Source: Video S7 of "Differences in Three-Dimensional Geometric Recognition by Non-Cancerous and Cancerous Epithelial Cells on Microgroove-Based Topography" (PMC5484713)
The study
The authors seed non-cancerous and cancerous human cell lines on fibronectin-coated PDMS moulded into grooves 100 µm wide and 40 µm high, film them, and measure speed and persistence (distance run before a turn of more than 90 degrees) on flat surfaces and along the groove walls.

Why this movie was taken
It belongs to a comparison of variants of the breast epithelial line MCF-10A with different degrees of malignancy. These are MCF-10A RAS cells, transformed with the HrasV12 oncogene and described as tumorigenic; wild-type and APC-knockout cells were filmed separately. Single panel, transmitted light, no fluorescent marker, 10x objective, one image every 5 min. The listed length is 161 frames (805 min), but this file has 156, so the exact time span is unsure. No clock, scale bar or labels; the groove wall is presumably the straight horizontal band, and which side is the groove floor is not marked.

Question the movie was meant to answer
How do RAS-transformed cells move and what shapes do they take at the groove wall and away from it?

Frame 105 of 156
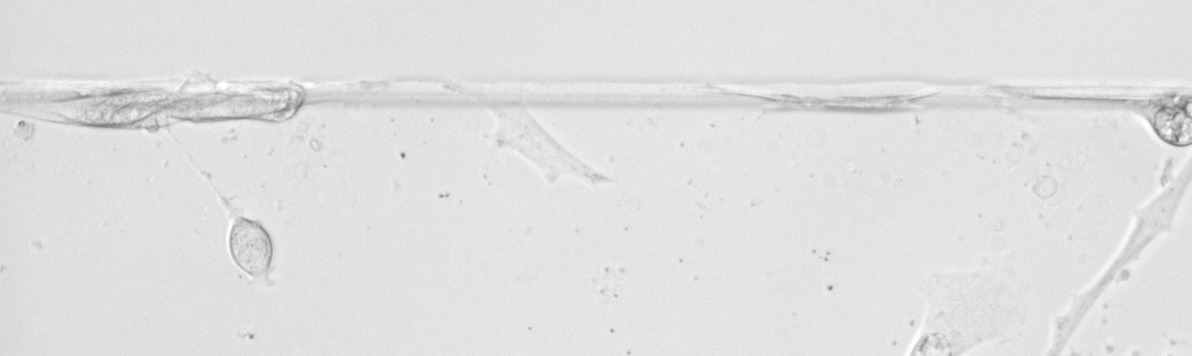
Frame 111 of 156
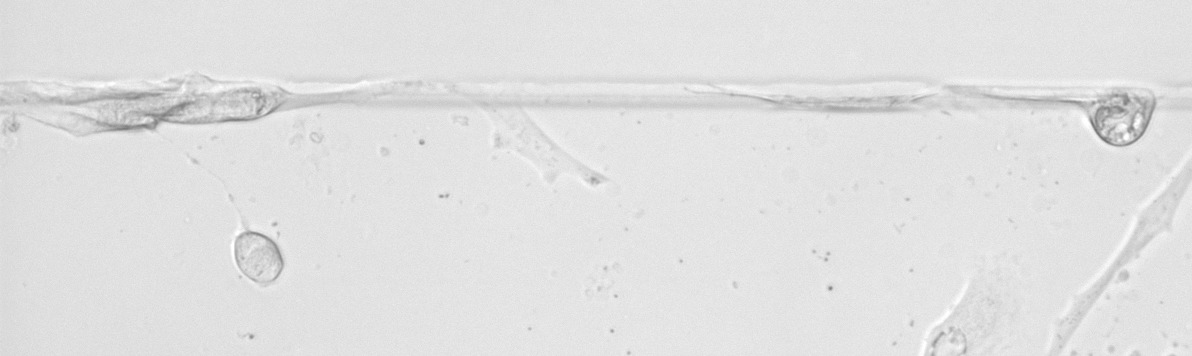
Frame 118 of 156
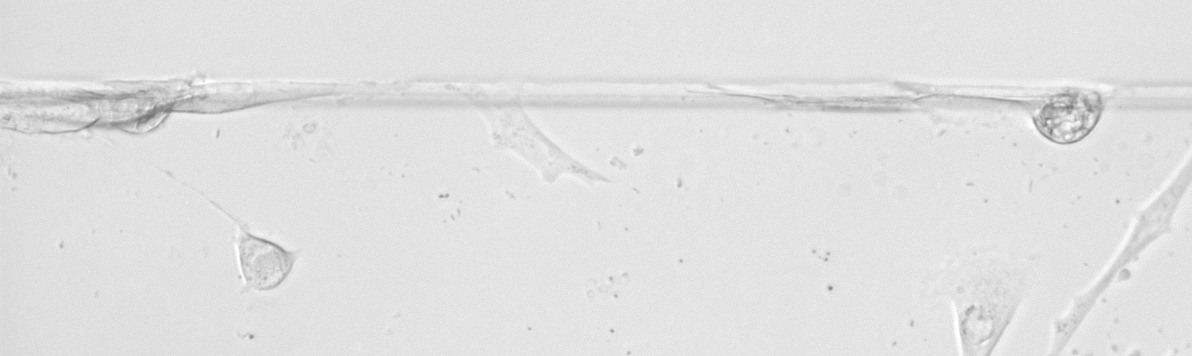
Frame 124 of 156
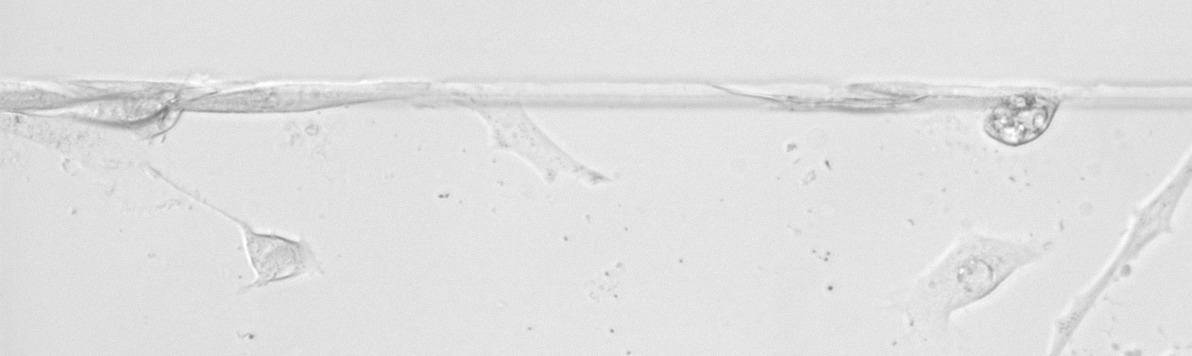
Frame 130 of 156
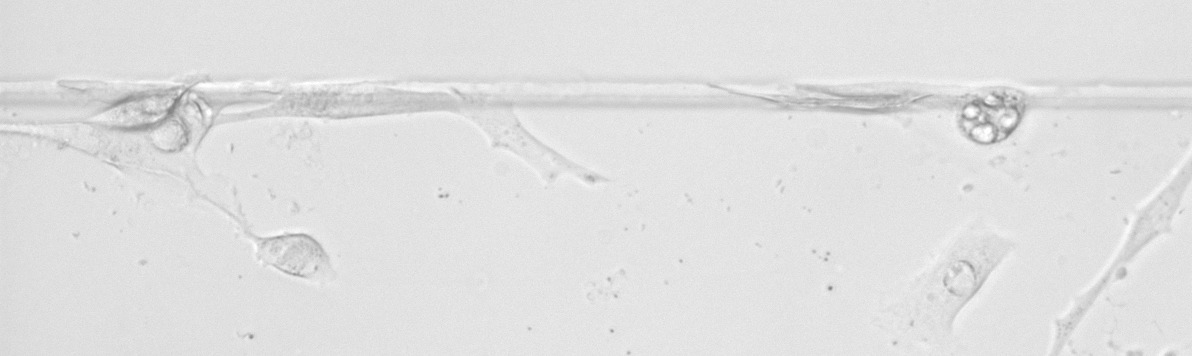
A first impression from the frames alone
The broad cell may be cycling: it repeats the same shape sequence and turns back at nearly the same distance from the wall. Seen: the cell fans toward the wall (around 118), becomes transverse (124-130), and retreats with a concave wall-facing edge (133-138). It then fans again (141), becomes oval (146), turns transverse (149-152) and retreats again (156). Its nucleus is closest to the wall at 124-130 and at 149-152, at almost the same distance, and furthest at about 138-142. By eye the repeat is about 25 frames, near two hours at 5 min per frame. The notes call these separate reversals; the repeated order and shared turning point suggest a cycle. Inference: an internal Rac/Rho-contractility oscillator, or confinement within the cell's own deposited matrix footprint, which is known to cause back-and-forth motion in other epithelial cells. Only about one and a half cycles are visible.

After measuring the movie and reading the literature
One cell circles a spot, repeating its shapes
One Ras-transformed breast cell, the only one of its kind seen to do so, crept almost twice around a small loop, repeating its shapes and turning back near the same place, but its phases were uneven and nothing shows that an internal clock drives it.

Only one cell, in the only RAS movie, was seen to do this, and the tests that would name a cause cannot be run on these files.

Seen: a broad cell on the open surface spreads a fan toward the groove wall, lets go at the rear, becomes oval, lies parallel to the wall and retreats; then it does so again. Its nucleus is closest to the wall at frames 127 and 151, with turning points 8 px apart after a 66 px excursion. Drift, repeated frames and splices do not explain it.

Two parts of the description change. The path is a loop, not back-and-forth: up, left, down, right, up and down again, turning the same way in 13 of 14 steps through about 620 degrees. And the timing is uneven: the first fan facing the wall lasted about 40 frames, the second about 6; the parallel phase lasted 8 frames, then 4. That speaks against a clock.

The shared turning point is weak evidence. Simulated random walks with this cell's steps had two turns in half of the tracks, a fifth of them within 8 px. The paper's plots put flat RAS cells at about 34 um/h with 28 um between sharp turns, so an out-and-back trip would take about 20 frames against 24 here.

The one-way turning is harder to dismiss. Net turning alone is reached by 3-11% of random walks, but with equally consistent sign by under 0.1%. I chose this test after seeing the path, it weakens at 5-frame steps (p up to 0.34), and the film held many cells to choose from. The same measure on four off-wall cells of two other lines found no loop (0 of 4), though these were read by eye and are not RAS cells.

Untested: why it turns. Chance curling of a short-run, multi-lamellar cell is my first choice (about 50%); fixed RAS cells show adhesions on several sides (Fig S3). A front travelling round the cell is next (about 25%). Footprint confinement, known in MDCK cells, fits the overlap of the two passes, but any tight loop overlaps and the predicted outward growth is absent.

Nuclear tracks of many isolated RAS and wild-type cells over 24 h, scored for signed turning, with a conditioned-substrate control, would decide.

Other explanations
1) A front that travels steadily round the cell (rotating polarity; Rac/Rho type as cause untested), about 25%. FOR: one-way turning through about 620 deg, rare in the random-walk null; new lamella beside the old one at 131-141. AGAINST: fan of about 40 frames versus 6; under two turns; one cell; sign test weak at 5-frame steps.
2) Confinement in its own deposited footprint, about 15%. FOR: 92-100% of the segmented area in 143-152 lies inside the union of 105-131. AGAINST: any close loop gives this; thin lamella is missed by the mask; the model in PMC8257581 predicts overshoot and a growing domain, whereas the second turn stopped 8 px short; retreat 134-136 entered ground not covered since frame 105 (10-19% of mask at two thresholds, 1-4% at the loosest).
3) Back-and-forth clock as first written, <5%: looped path, uneven phases.
4) Repulsion by the oblique neighbour, about 5%: nearest tip about 40-50 px away by eye, no contact seen; thin filopodia could be missed.
5) Imaging artefact, <1%.

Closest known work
Nearest: PMC8257581 (opened by keyword): single MDCK, Caco2 and some RPE1 cells oscillate on 1D tracks, and footprints confine paths in 1D and 2D. Same: an isolated epithelial cell revisits its own ground. Differs: many cells, conditioned-substrate test, growing amplitude in MDCK; its regular oscillation is described for 1D. Left as new: only one looping path with a repeated shape order in one RAS MCF-10A cell on an open plane.
PMC7929972 (opened by keyword): GTPase/actin models with spiral waves that deform a model cell; theory, no circling cell matched.
PMC6705860 (opened by keyword): microglia run and turn, biased ruffles set the turn; turns about every 2 min, zigzag.
PMC11658709 (abstract only): Rac1 domains rotate and oscillate in Dictyostelium.
PMC2581918 (abstract only): ordered shape patterns in migrating Dictyostelium.
Eight searches of open-access titles and abstracts found nothing on looping MCF-10A RAS cells.

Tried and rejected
Drift, repeated frames, splice: rejected. Segmentation of 60-104 was swamped by debris and is unused; that phase is described by eye. Autocorrelation as proof of a period: rejected, too few passes. Automatic S6 tracks jumped to other objects and were replaced by positions read by eye. My first draft counted '40 of 42' same-sign turns; this pooled three interleaved samplings of one track and is withdrawn for 13 of 14. Frames 105-113 and 137-145 have the nucleus near the image border, read partly by eye; the first far turning point may lie outside the image. The um scale of this file is unknown.

